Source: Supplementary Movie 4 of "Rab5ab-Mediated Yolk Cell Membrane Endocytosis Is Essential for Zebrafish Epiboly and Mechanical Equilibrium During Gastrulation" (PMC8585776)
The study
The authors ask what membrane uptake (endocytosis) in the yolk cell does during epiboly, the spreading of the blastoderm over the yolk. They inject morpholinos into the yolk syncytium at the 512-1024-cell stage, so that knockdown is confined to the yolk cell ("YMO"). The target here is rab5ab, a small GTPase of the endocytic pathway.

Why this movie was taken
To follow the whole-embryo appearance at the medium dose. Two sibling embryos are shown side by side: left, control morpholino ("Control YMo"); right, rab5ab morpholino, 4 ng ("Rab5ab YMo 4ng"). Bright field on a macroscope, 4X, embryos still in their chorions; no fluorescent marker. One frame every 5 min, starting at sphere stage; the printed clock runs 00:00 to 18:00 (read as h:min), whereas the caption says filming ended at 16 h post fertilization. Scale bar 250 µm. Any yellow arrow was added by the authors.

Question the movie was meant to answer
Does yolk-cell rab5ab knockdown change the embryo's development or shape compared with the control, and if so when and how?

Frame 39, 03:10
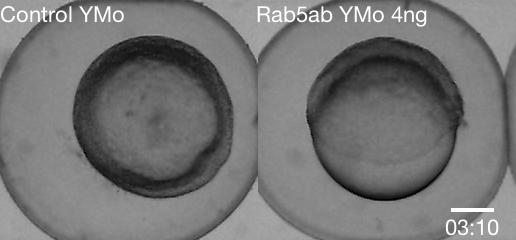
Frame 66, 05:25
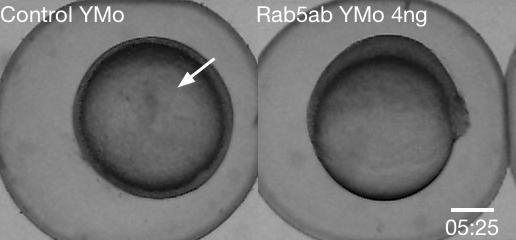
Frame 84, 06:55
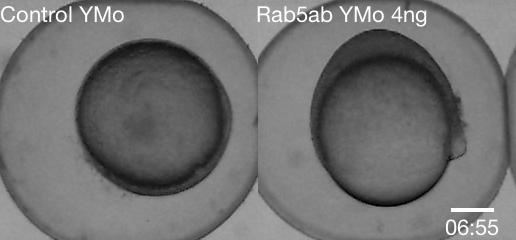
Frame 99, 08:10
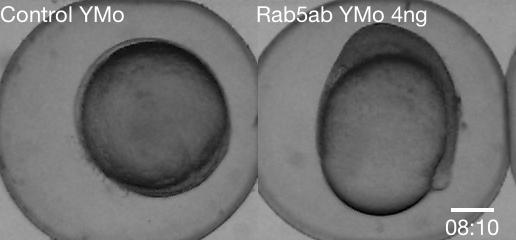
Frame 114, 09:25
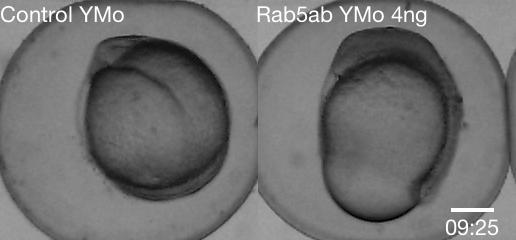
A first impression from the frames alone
A pale, blunt lobe leads the dorsal band vegetally while standing proud of the yolk. Seen: a translucent lobe forms at the lower end of the ragged mass by about 06:10, projects outward from the yolk surface, keeps a blunt pale front as it moves vegetally through 08:10, then bends inward against a yolk notch by about 08:40. Inference: axial tissue may be extending faster than the yolk-attached margin moves, so that it bulges as a free lip over the margin rather than lying flat. Its paleness suggests a different content from the cap, perhaps dorsal forerunner cells, a fluid-filled enveloping-layer blister, or a yolk-cell protrusion. The inward turn might be delayed involution or simple buckling.

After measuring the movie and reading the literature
A pale tissue lobe leads a stalled margin
In one zebrafish embryo whose yolk cell was depleted of rab5ab, tissue piled up at one side of the slowed spreading edge and then travelled down the yolk as a pale blunt lobe that joined the later tail end; it is probably the tail-forming tissue, but no marker tests this.

What cannot be settled comes first. No marker identifies the lobe, it is one embryo, and none of the 3 other knockdown movies showing the margin in profile has the same pale travelling lobe. Its cause is untested.

The lobe itself is real. It stands 15-17 px, about 90-100 um, above the yolk at most times from 05:05 to 07:55, against 6-8 px on the opposite flank. It is paler than the band above it, 0.70-0.81 of background against 0.40-0.52 up to 08:10. Fixed debris and even frame differences argue against in-plane turning or splicing.

From 03:35 to 05:05 the yolk contact hardly moves while the tissue behind it thickens; then contact and lobe advance together, about 300 um between 06:10 and 08:10. This fits the first reader's idea that tissue arrived faster than the attached edge moved. A free lip hanging over the margin is not supported: sampled rows show no bright gap beneath the lobe, and its dark front line meets the yolk outline. The outline measure agrees in 14 of 14 frames, but it would do so by construction, so it is not a test. Involution cannot be seen.

Followed forward, the lobe grades into the tail end. One control embryo makes a pale projecting bud of similar contrast. I therefore favour tail-forming tissue on a margin still open, at about 50%. Against this, the raised step began by 03:35-04:35, before the control closed (05:25), so a tail bud can explain only the later pale stage; and the control bud came into view after that embryo rolled, so timing cannot be compared. Two of the 3 other profile movies show blunt or thick margins with a notch, but Video 9's outward step is small. A wound beside the clump present at 00:00, or a blister, remain serious rivals.

The source paper prints the lobe in Figure 2D at 06:20 without comment. Its text reports deep cells folding away from the syncytial layer, a yolk constriction ahead of the margin and timely convergence and extension; Figure 2B shows an open back. Earlier rab5ab work reports fluid beneath the blastoderm and layers out of step. What is left as new is a measured description of one lobe. Figures 1, 4, 5, S1 and S5 were not opened. The test is sox17 and tbxta reporters with enveloping-layer and yolk markers, in several embryos without debris, at 03:30-09:00.

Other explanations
1. Injection wound or extruded cells disturbing the margin, about 17%. For: clump on this flank from 00:00, and the pale lobe is absent in the other 3 profile movies. Against: debris stays behind while the lobe moves and joins the tail end.

2. Fluid blister under the enveloping layer with deep cells lagging, about 15%. For: transparency, smooth thin front line, fluid under the blastoderm in whole-embryo knockdown (PMC4294769), detachment of deep cells in the source paper. Against: gradual grading into the band and persistence as tail end.

3. Dorsal forerunner cells alone, about 8%. For: they lead the dorsal margin (established knowledge). Against: a lobe about 100 um high seems large for that cluster (established knowledge, not measured).

4. Tilt of an ordinary margin, about 7%. Against: over 3 h in profile, twice the height of the opposite flank in the same frames, no in-plane rotation. Roll about the animal-vegetal axis is not excluded.

5. Yolk-cell protrusion, about 3%. Against: it lies outside the continuous dark yolk line.

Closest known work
Nearest: PMC8585776 (source, opened): the same embryo, lobe printed; deep-cell folding, yolk constriction, timely convergence-extension and open back described. Left as new: only the description and measurement of a pale raised lobe moving at the margin, in 1 embryo.

PMC4294769 (opened by keyword): whole-embryo rab5ab morpholino; slowed epiboly, fluid between blastoderm and yolk, layers out of step, margin pinching the yolk. Differs: not yolk-restricted, organizer lost; no such lobe in the passages read.

PMC12912265 (opened by keyword): camsap2a mutants resemble rab5ab yolk knockdown; no lobe in passages read.

PMC2652113 (opened by keyword): betty boop, margin constriction at 50% epiboly and yolk bursting; no surviving axis lobe.

PMC3008747, PMC2783034, PMC8460252: abstracts only, leads not tests. That axis tissue can form while epiboly stalls is general knowledge; I found no open paper that tests it for this lobe.

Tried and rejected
In-plane rotation and splicing: rejected. Free lip over the margin: not supported by images and row profiles, but the outline measure could not have shown one. First contour fit failed at frames 14 and 112 and was replaced by a check. Debris minimum was unusable in frames 44, 84, 112, 124. Video 9's printed arrows contaminate its contour, so it is used descriptively. Matched timing with a control tail bud: not testable. A read of PMC2783034 and the unopened figures could not be run; calls exhausted.

